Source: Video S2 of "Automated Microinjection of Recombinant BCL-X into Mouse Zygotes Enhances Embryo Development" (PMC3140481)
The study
The authors built a robotic system that injects material into mouse zygotes (fertilised one-cell embryos), and used it to deliver a recombinant protein, BCL-XL, to test its effect on embryos cultured in a suboptimal medium.

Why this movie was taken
It shows the robotic system at work. Zygotes, about 100 µm across, are held by vacuum over micrometre-sized through holes in a glass device. A motorised X-Y stage and a rotational stage move and turn the zygotes, and a motorised micromanipulator drives the glass injection micropipette, guided by a camera on an inverted microscope. The view is a single grey transmitted-light panel; there is no fluorescent marker. Movement of the whole field can come from the stage or from refocusing, not from the cells. Mouse strain and injected material are not stated for this movie. No clock or scale bar is visible in the two frames seen; frame interval and playback speed are not given, and many frames are repeats.

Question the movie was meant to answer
How does the system position the micropipette and the zygotes, and what happens to each zygote when it is injected?

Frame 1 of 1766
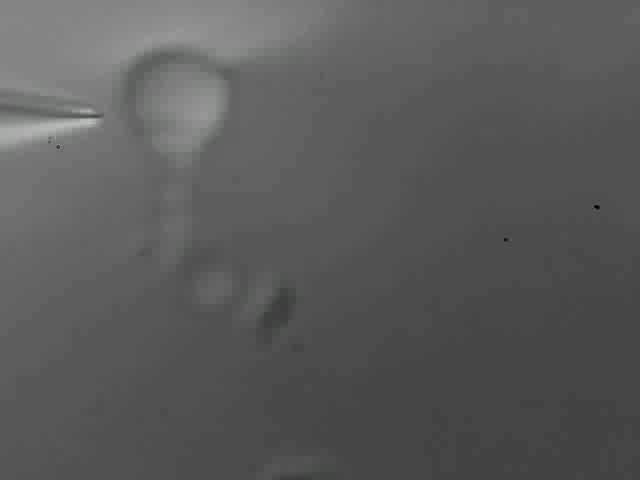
The system is the mouse zygote, a single fertilised cell about 100 µm across including its coat, which must stay intact to cleave. Its cytoplasm is bounded by a soft, stretchable plasma membrane, the oolemma, and surrounded by the zona pellucida, a tough glycoprotein shell. Between them lies the fluid-filled perivitelline space, where the polar bodies sit, and inside, the maternal and paternal pronuclei stay separate until they break down for the first division. In mouse zygotes generally, a needle dimples the zona and then the elastic oolemma before breaking through, and the cell survives only if its membrane reseals. Here suction should hold each zygote while the robot lines up the needle, testing whether material can be delivered without lysis.

At this moment no zygote can be identified with confidence, and nothing has been injected. The micropipette tip is sharp and stands free in the medium, while the rounded, tailed body beside it is blurred and so lies in another focal plane. I see no zona, perivitelline space or pronuclei in it, so it is probably a feature of the glass device, although a badly defocused cell cannot be excluded. The system therefore appears to be still calibrating or positioning the needle.

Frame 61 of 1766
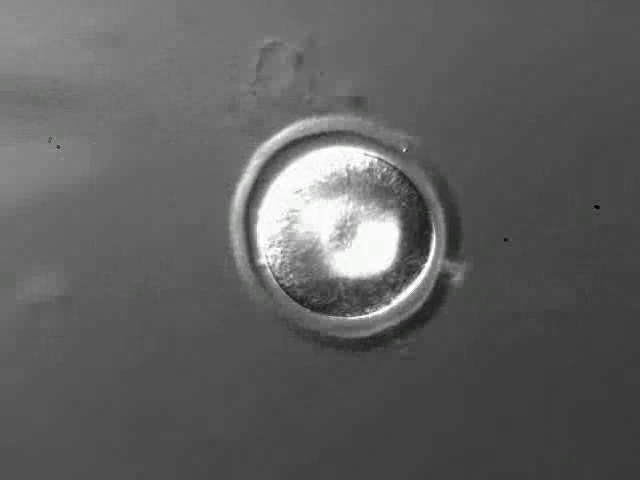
The first identifiable zygote is now in place for injection and looks intact. Its zona pellucida forms an unbroken ring around a round, smooth-edged cell with granular cytoplasm, and the narrow perivitelline space is slightly wider on the side facing the needle, so the oolemma has not burst or collapsed. No polar body is clear. The glare at the cell's centre is probably light from the suction hole beneath, focused by the cell, and it hides any pronuclei, so I cannot tell the stage within the first cell cycle.

The needle first went out of focus while the field stayed still, so it was probably raised clear of the cells. The stage then quickly brought the zygote in. A small tag on the zona kept its orientation, so the cell travelled without rolling, as expected if vacuum holds it. The tailed body shifted along with the stage and stayed blurred, which supports its being part of the device. Nothing has touched the zygote yet.

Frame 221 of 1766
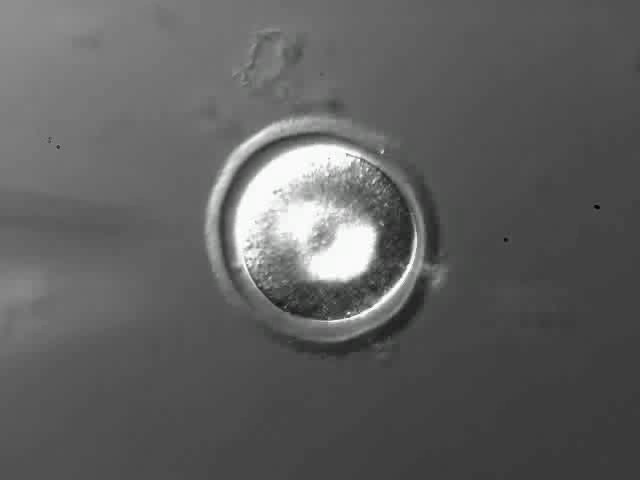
The zygote has taken its first needle entry and come through without lysing. The micropipette lined up with the zona pellucida, then pushed into the cell, sliding the whole zygote about a quarter of its width along the needle's axis at first and about a sixth while the needle was held. A mark on the surface beside it stayed put, so the push, not the stage, moved the cell. The shaft became visible crossing the needle-side cytoplasm, and streaks appeared across the far half, probably from the tip or from oolemma stretched ahead of it. The central glare also changed shape and later returned, as expected if the cell focuses this light and moved over its source.

After withdrawal the zygote is back in place and round, its cytoplasm still granular and its perivitelline space still clear, with no leak or collapse. Either the oolemma was pierced and resealed, which in other cells depends on calcium-triggered membrane repair, or it only stretched and sprang back. No swelling or plume distinguishes these, so delivery is unproven, and the hidden pronuclei leave any target unknown. The zona tag kept its bearing in the plane of view but snapped into sharp focus during the push, so the zygote probably tipped or lifted off its seat before suction drew it back.

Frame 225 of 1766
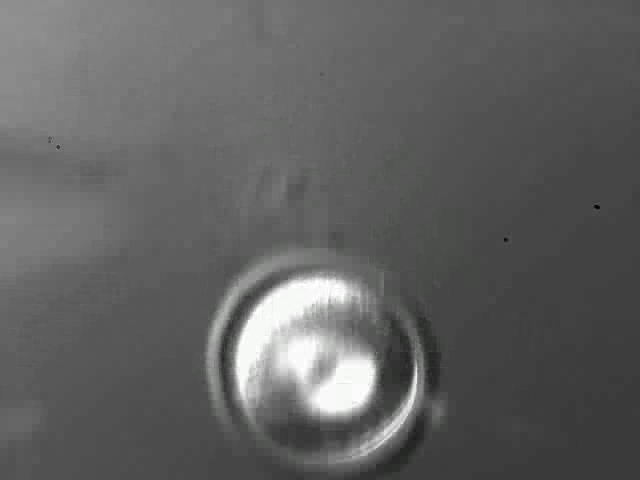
The zygote is being carried away from the injection site, and it travels as an intact cell still seated on its holder. The cell, its zona tag and the debris lying on the surface nearby all move by about the same distance in the same direction, slowly at first and then faster, so the stage is driving the motion. The tag keeps its bearing and the perivitelline gap its shape, so the zygote neither rolls nor slides, as expected if suction still grips the zona. The central glare travels with the cell, which fits light from its own hole, although the cell's lens effect alone could do the same.

The blurred micropipette shaft does not follow the zygote, so needle and cell have separated without visibly drawing out cytoplasm. The oolemma still encloses a full, round cell; the lost granularity is motion blur. This short survival still cannot distinguish resealing from stretching without puncture.

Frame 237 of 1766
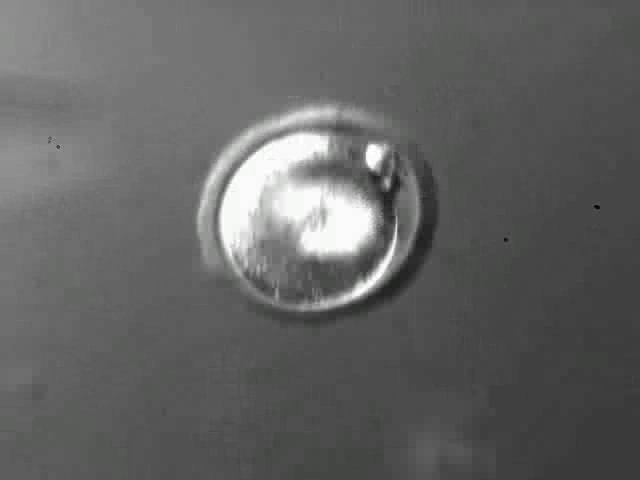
A second zygote has replaced the injected one, and this cell shows the clearest sign of meiosis so far. In its perivitelline space, on the side away from the needle, sits a small refractile body with a smaller piece beside it, probably a polar body and a fragment, or both polar bodies. In mouse eggs generally, fertilisation triggers meiosis II to finish and the second polar body to be pinched off, but a first polar body alone would not prove fertilisation. The oolemma looks slightly flattened next to it, and the zona encloses both.

The first zygote left the field still round, so its later fate cannot be followed. The new cell entered as the old one's surroundings moved off the same way, in rapid steps, so the stage swapped them. The polar body kept its bearing as the zygote travelled, so the cell did not roll, consistent with suction. The blurred needle drifted slightly the other way and has not touched this cell. The central glare still hides any pronuclei.

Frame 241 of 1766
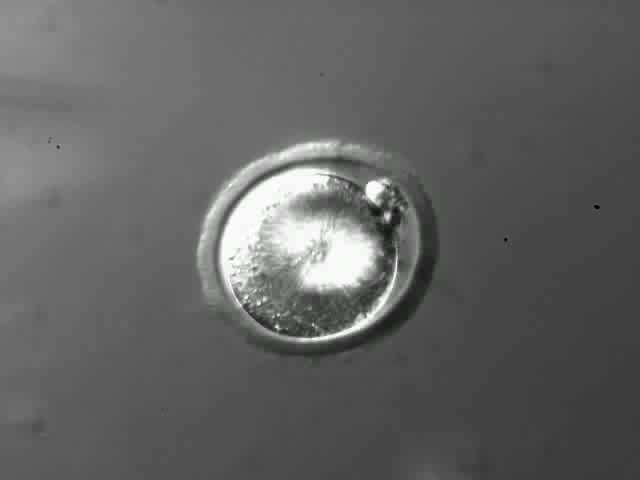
The second zygote has reached the injection position intact and is almost at rest, and its meiotic remnant can now be read better. With motion blur gone, granules (probably organelles and yolk-like inclusions) fill the cytoplasm up to a smooth, continuous oolemma, with no sign of lysis. The body in the perivitelline space looks like a bright lobe joined to a granular cluster. That fits a fragmenting polar body: in mice the first often degenerates soon after it is extruded, while the second can survive for days (PMC9337984). Two overlapping polar bodies remain possible, so this still does not prove fertilisation.

The cell and the blurred features of the device shifted together by about the same distance, so the stage made this short move. The polar body kept its bearing and the perivitelline gap its shape, so the zygote did not roll. The micropipette stays blurred and clear of the zona, so nothing has been injected, and the central glare still hides any pronuclei.

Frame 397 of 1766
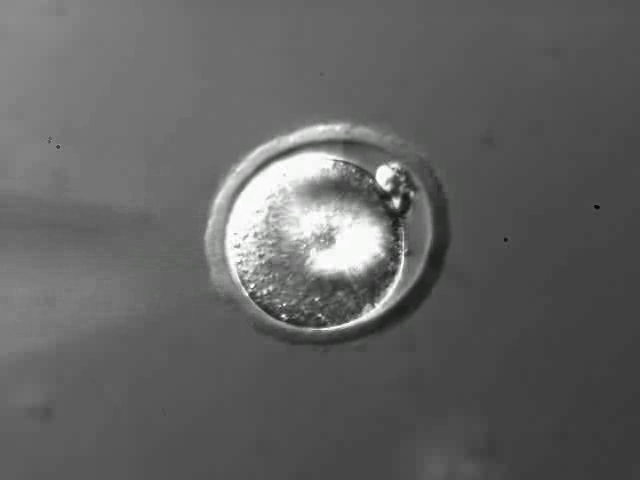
The second zygote has now taken a needle entry and recovered its place, and this time the elastic deformation is plain. The micropipette came to the zona pellucida and drove in. The cytoplasm then elongated along the needle's path, its far edge bulging until it nearly closed the perivitelline gap, and the polar body was carried outward with it. Fine streaks in line with the shaft run deep into the far half, probably the tip or a sleeve of oolemma drawn in ahead of it.

The whole zygote also slid about a fifth of its width away from the needle at first, and about a tenth while the needle was held, while the blurred device feature stayed put; the shift reversed on withdrawal. Suction therefore probably gives under load and then recentres the cell, and the polar body's bearing returned.

The cell rounded up apart from a slightly flatter far edge, the gap reopened and granules stayed enclosed, with no leak or obvious swelling. The recoil shows that the cell surface is elastic, but not whether it was punctured and resealed, so delivery remains unproven. The needle has since backed off out of focus; the glare still hides any pronuclei.

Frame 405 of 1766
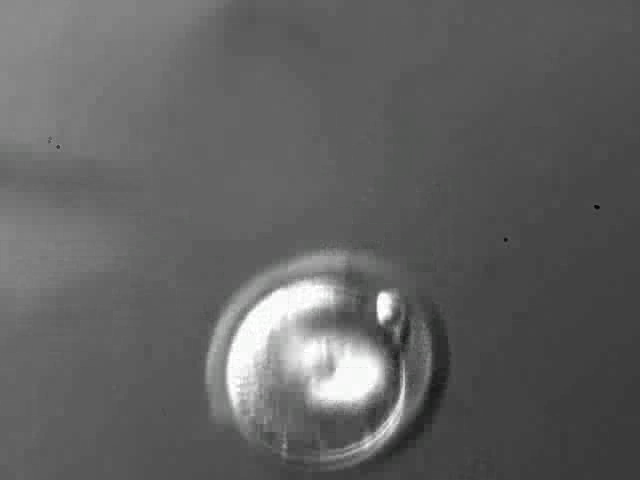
The second zygote is being moved off after its injection and is still a closed, round cell. It fills the same share of its zona as before, and the perivitelline gap is still widest beside the polar body. It is therefore neither visibly swelling, as water entry through an unsealed wound would cause, nor shrinking from lost cytoplasm. In mouse eggs generally, cortical actin tension helps keep the cell round. No delayed lysis shows, but any small leak would be hard to see, and this is too early to judge survival or delivery.

The zygote sits still at first, then moves slowly and speeds up across the needle's axis. Nearby debris initially moves with it, so the stage is driving. The polar body keeps its bearing, so suction probably still holds the zona without letting the cell roll; its lost granularity and doubled far edge are motion blur. The blurred needle drifts the opposite way, as it did during the first exchange, so it is separate from the cell and draws out no visible cytoplasm.

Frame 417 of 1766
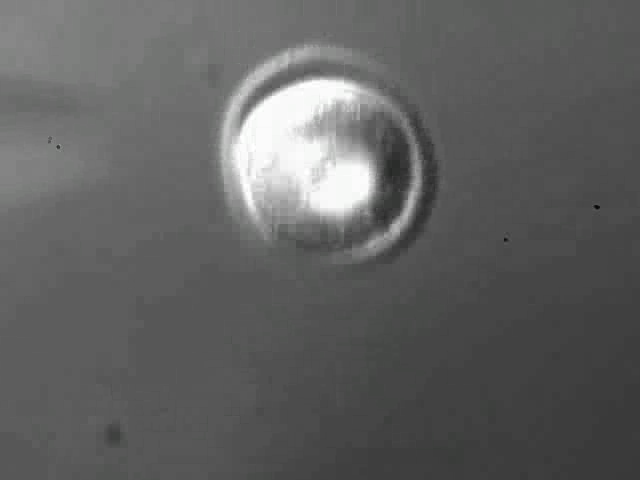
A third zygote has replaced the second and looks intact before any needle contact. Its zona pellucida surrounds a round cell with a mostly traceable oolemma, and the perivitelline space is widest on the side trailing its travel, toward the needle, where the cell edge looks slightly flattened. No polar body shows there. One could lie above or below the focal plane, be hidden by the cell, or have fragmented, so its absence does not argue against fertilisation. Motion blur and glare hide the pronuclei and most cytoplasmic granules.

The second zygote left still rounded, with its polar body keeping its bearing, so its longer-term survival is unknown. The field then held no cell before the third entered from the opposite side. The new zygote and a blurred surface particle move together by about the same distance, so the stage carries it, consistent with suction holding the zona. The needle remains blurred and away from the cell, having drifted slightly the other way, as in the earlier exchanges.

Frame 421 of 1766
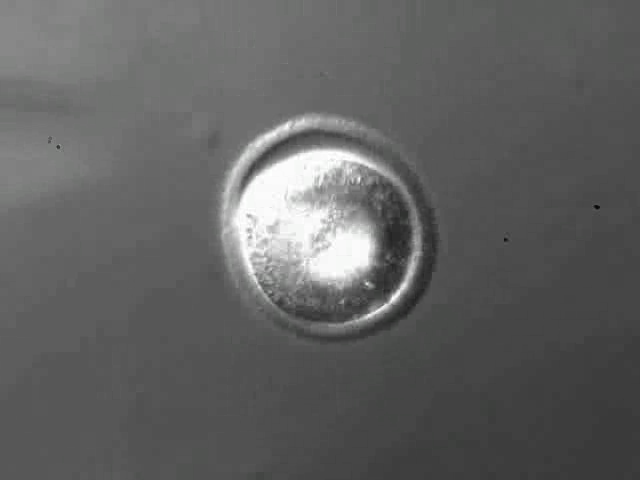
The third zygote has reached the injection area intact, and now that motion blur has gone its oolemma can be followed as a smooth, closed boundary. Granular cytoplasm fills the cell right up to that membrane, including along the edge that was smeared before, with no bleb, leak or collapse.

The cell sits off-centre in its zona pellucida, close to it on the leading side, with a crescent of perivitelline space on the trailing side. The crescent stays the same now that the image is sharp, so it is not just motion blur. Perivitelline space is often widest beside a polar body, so one may lie there out of focus, but none is visible.

The zygote and a faint blurred particle beside it moved by about the same distance, so the stage made this step. The crescent kept its bearing, so the cell did not visibly roll, consistent with suction. The blurred needle barely moved and remains clear of the zona; glare still hides any pronuclei.

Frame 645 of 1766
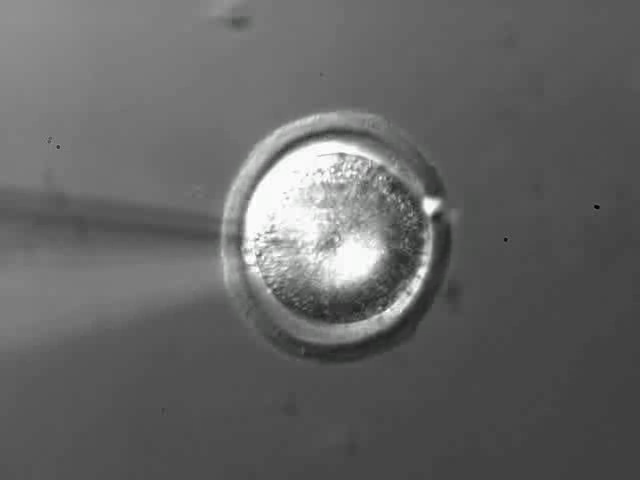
A fourth zygote has now been entered and looks intact, after the third survived its own injection. The push slid the third about a sixth of its width, and the needle crossed almost the whole cell: streaks met the far oolemma, which was interrupted there, and a dark point just beyond vanished when the needle left. The tip therefore probably pressed this membrane against the zona or pierced it; operators do push to the far side to break the oolemma, which can otherwise fold in around the tip (PMC6526459). As the needle backed out, it drew the zygote slightly after it until released, probably by drag in the zona. The crescent of perivitelline space reopened without leak or collapse, although a few new specks near the far edge suggest locally disturbed cytoplasm.

The film then cuts, through a patchwork transition, to the fourth zygote already meeting the needle, so its arrival is not shown. Streaks ran deep along the needle's axis and have largely faded as the needle withdrew to the zona. Meanwhile the zygote slid back, and a refractile bead swung from outside the zona to about 10 µm nearer the cell's centre. The bead is therefore probably debris on the zona, and the zygote had tipped under the push, perhaps by 30 degrees, then righted itself. It stays round with granules enclosed; neither delivery nor membrane resealing is shown, and the pronuclei remain hidden.

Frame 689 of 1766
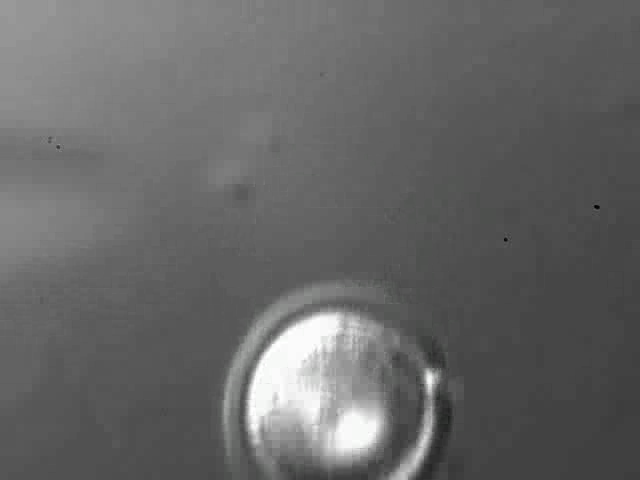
The fourth zygote has kept its round form after the needle left and is now being carried away. For most of the interval the micropipette waited beside the zona pellucida; it then faded and withdrew while the cell stayed still, drawing out no visible cytoplasm. Granules remained enclosed and the perivitelline gap stayed steady, without the swelling or shrinkage expected from a large unsealed wound.

Faint streaks persist in the needle-side cytoplasm after withdrawal, so these probably mark displaced organelles or a strained cortex rather than the needle itself. A small rounded bead at the cell edge nearby may be a bleb of oolemma at the entry site, or a perivitelline fragment; it does not visibly grow or leak.

The zygote and surface debris then move rapidly together, so the stage drives the exit. The far-side refractile body keeps its bearing, showing no roll, consistent with suction. Motion blur and the cut-off lower edge now prevent a full check of the oolemma, and delivery remains unproven.

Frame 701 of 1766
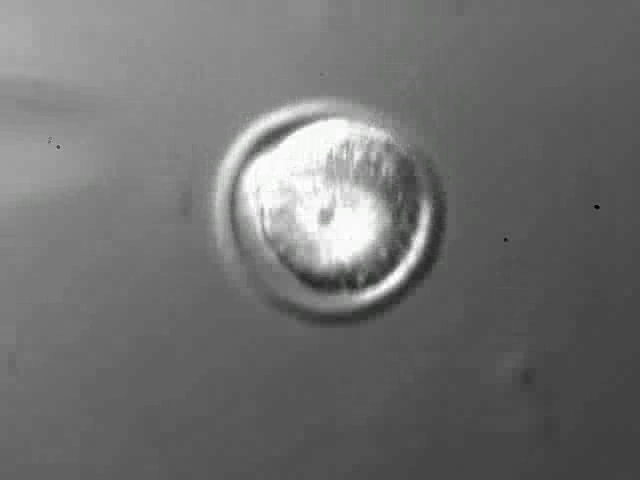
A fifth zygote has replaced the fourth and is arriving uninjected, with an uneven outline that was there when it came into view. On the needle-facing side its edge bulges toward the zona pellucida, while a darker contour inside the bulge seems to continue the cell's curve. The bulge is therefore probably a polar body overlapping the cell, though a locally deformed oolemma is possible. The zona is closed around a perivitelline space widest beside and below the bulge, and granules stay enclosed, so there is no sign of lysis.

A small dark spot in the central glare travels with the zygote. It could be a nucleolus, since mouse pronuclei contain prominent ones, but without a pronuclear outline it could equally be an inclusion or a feature of the suction hole.

The fourth zygote left as a smooth curve, its later fate unknown. The fifth and nearby debris move by equal amounts, so the stage is carrying them, and it has slowed without yet stopping; the bulge keeps its bearing, so the cell does not roll. The needle remains blurred and clear.

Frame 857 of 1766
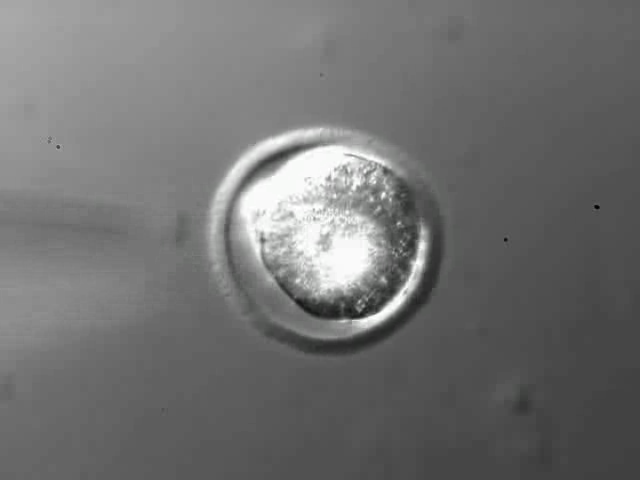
The fifth zygote has been entered by the needle and has come through with its shape unchanged. The stage first nudged it into line and the micropipette reached the zona pellucida. The needle then drove in, and the whole zygote slid about a quarter of its width while nearby debris stayed put, settling to about a sixth while the needle was held. Fine streaks crossed the cytoplasm to near the far oolemma, and a refractile lobe about 10 µm long grew at their deep end during the hold. It could be a droplet of injected fluid or a pocket of oolemma folded around the tip; both are known from zygote injection (PMC6526459). It vanished as the needle left, and the zygote was tugged slightly toward the needle before springing back. The needle lingered at the perivitelline space before backing away, perhaps a pause in the robot's withdrawal cycle.

The oolemma is closed, granules are retained and the crescent gap is as wide as before, so no large wound stayed open. Puncture and delivery remain unproven.

Under load a dark, scalloped line set the bulge apart from the cell, and the bulge survived unaltered, favouring an overlapping polar body over a temporary deformation. The dark spot darkened and then faded in place, so its identity stays uncertain. Faint needle-side streaks preceded contact here, so those in the fourth zygote need not reflect injection.

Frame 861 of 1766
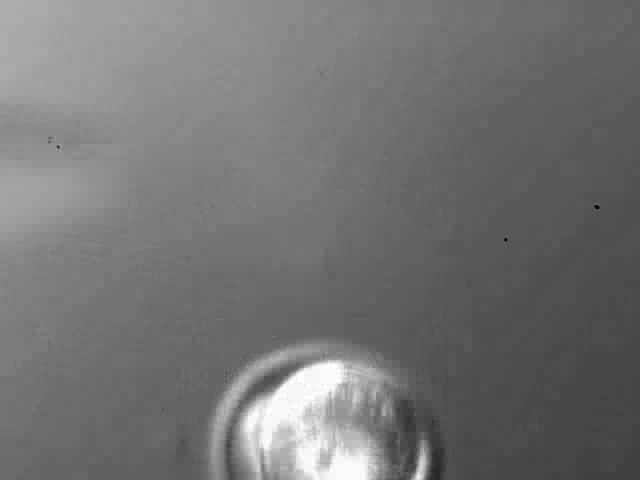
The fifth zygote is leaving the injection site as a rounded cell, with no delayed collapse after its needle entry. Early in the move, when all of it is still in view, the cell fills the same share of its zona pellucida and the crescent of perivitelline space is as wide as before. It is therefore neither visibly swelling nor losing cytoplasm. Its far side then leaves the field, so later survival and delivery stay unknown.

The needle-side bulge keeps its bearing and now looks like a small lobe outside a smooth arc that continues the cell's outline. This strengthens the case for a polar body beside or over the cell, although motion blur can double an edge.

The zygote and nearby debris at first shift equally, and the cell then speeds up, so the stage drives the exit, with suction probably preventing roll. The blurred needle drifts the opposite way and draws out no visible cytoplasm.

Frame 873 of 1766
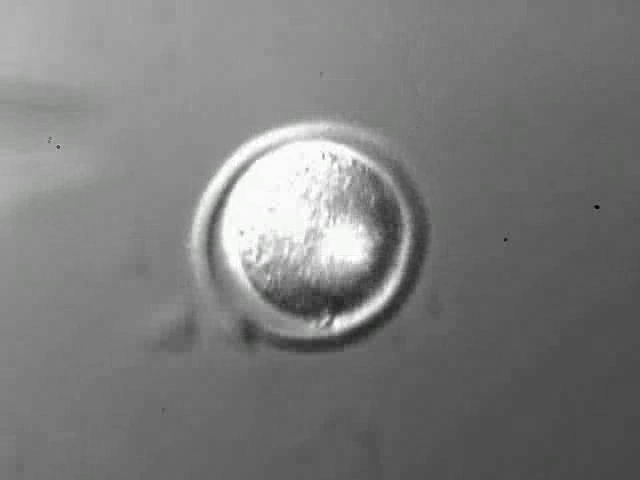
A sixth zygote has replaced the fifth and looks intact before any needle contact. Its smooth, round oolemma encloses densely granular cytoplasm, and its zona pellucida is closed around a perivitelline space that is narrow almost all the way round. At the edge leading its travel, a small refractile cluster interrupts the gap. It is small for an intact polar body, so it is probably a polar body fragment, or one partly out of focus; debris caught in the space would look similar. It therefore does not prove fertilisation.

The fifth zygote left with only its zona edge last in view, so its fate is unknown. The new one entered from the opposite side, and the dark debris next to its zona moved the same distance, so the stage carried both. The cluster kept its bearing, showing no roll, consistent with suction. The sharp granules now suggest it has slowed or stopped.

The glare sits off-centre, away from the needle, perhaps because the cell is not centred over its hole. No pronuclei can be made out. The needle remains blurred and clear.

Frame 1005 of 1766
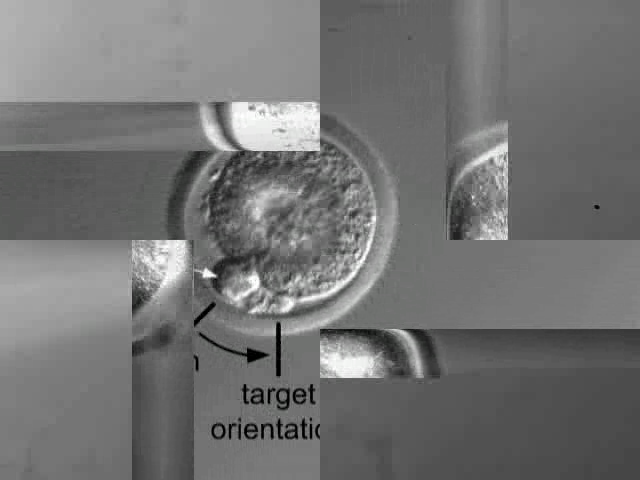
The sixth zygote takes the needle, slides farther than those before it, and springs back. As the needle drove in, the whole zygote slid about a third of its width along the needle's axis while surface debris stayed put, against up to about a quarter earlier, so suction let it shift. It settled to just under a fifth while the needle was held, perhaps because a coat gave way or the needle eased back. The entry-side perivitelline space closed and the far gap opened, probably because the dimpled zona pressed on the oolemma. A fine streak ran deep into the cytoplasm, to near the far oolemma. The zygote was tugged slightly toward the departing needle and then returned to its place with its refractile cluster in position, granules enclosed and no swelling; puncture and delivery remain unproven.

The movie then cuts, mid-transition, to another zygote, with an arrowed, probable polar body and a "target orientation" mark; the displaced pieces are no cell event. The arrow indicates planned rotation, probably taking the polar body off the needle's path. A paler central patch may be a pronucleus, but no outline confirms it.

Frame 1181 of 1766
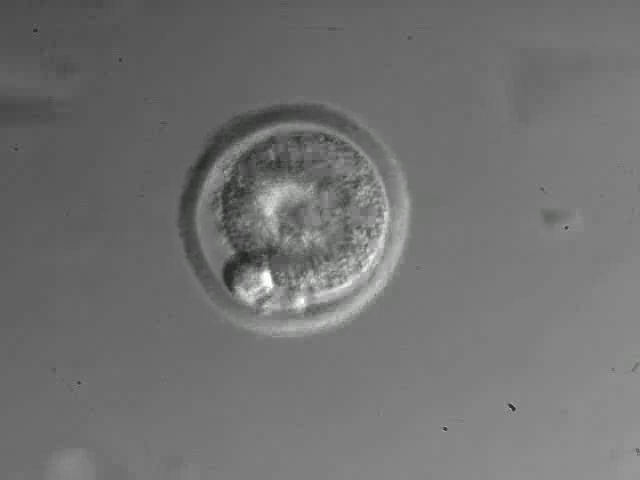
The zygote has just begun to be moved for its planned rotation, with no needle contact, but it has not yet measurably turned. The caption identifies the large body in the perivitelline space as a polar body, settling the earlier "probable". For most of the interval the picture is a held frame, both with the caption and after it goes, so this stillness says nothing about physiology. At the end the zygote shifts while fixed optical specks stay put. Particles on the surface on either side shift with it and the line between them keeps its angle to within a fraction of a degree, so the stage has carried the cell sideways without turning it. The altered look of the polar body and of the smaller body beside it is blur or refocusing rather than a swing.

The zona stays closed and the perivitelline gap keeps its width, so the cell is carried without visible shear. The softened granules are also blur or compression. In mouse zygotes generally, the second polar body forms near the maternal chromosomes, so turning it off the needle's path could protect them. The pale central patch is still unconfirmed as a pronucleus.

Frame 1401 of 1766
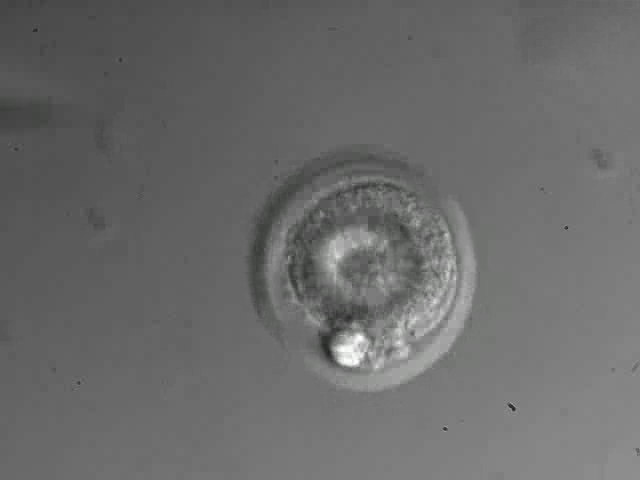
The zygote is now clearly rotating, carrying its whole meiotic arrangement round as one body. The polar body has swung by roughly a quarter of a right angle or slightly more, away from the needle side, and the smaller lobe and granular fragments beside it have turned by about the same amount. It turns in small increments, with shifts in position that suggest the stage recentres it. A blurred streak on the nearby surface turns the same way, so the rotational stage is driving, not cytoplasmic movement or cell rolling.

The constant spacing of polar body, fragments and oolemma implies that suction on the zona turns the cell inside too, probably because the tight perivitelline space and polar-body contacts couple them. The cell keeps its size and granules. The apparent gaps in the zona are blur and directional shading, not rupture.

The pale central crescent did not turn with the polar body, so it is probably optical shading or lensing; a round pronucleus beneath remains possible. The blurred needle stays clear of the zona.

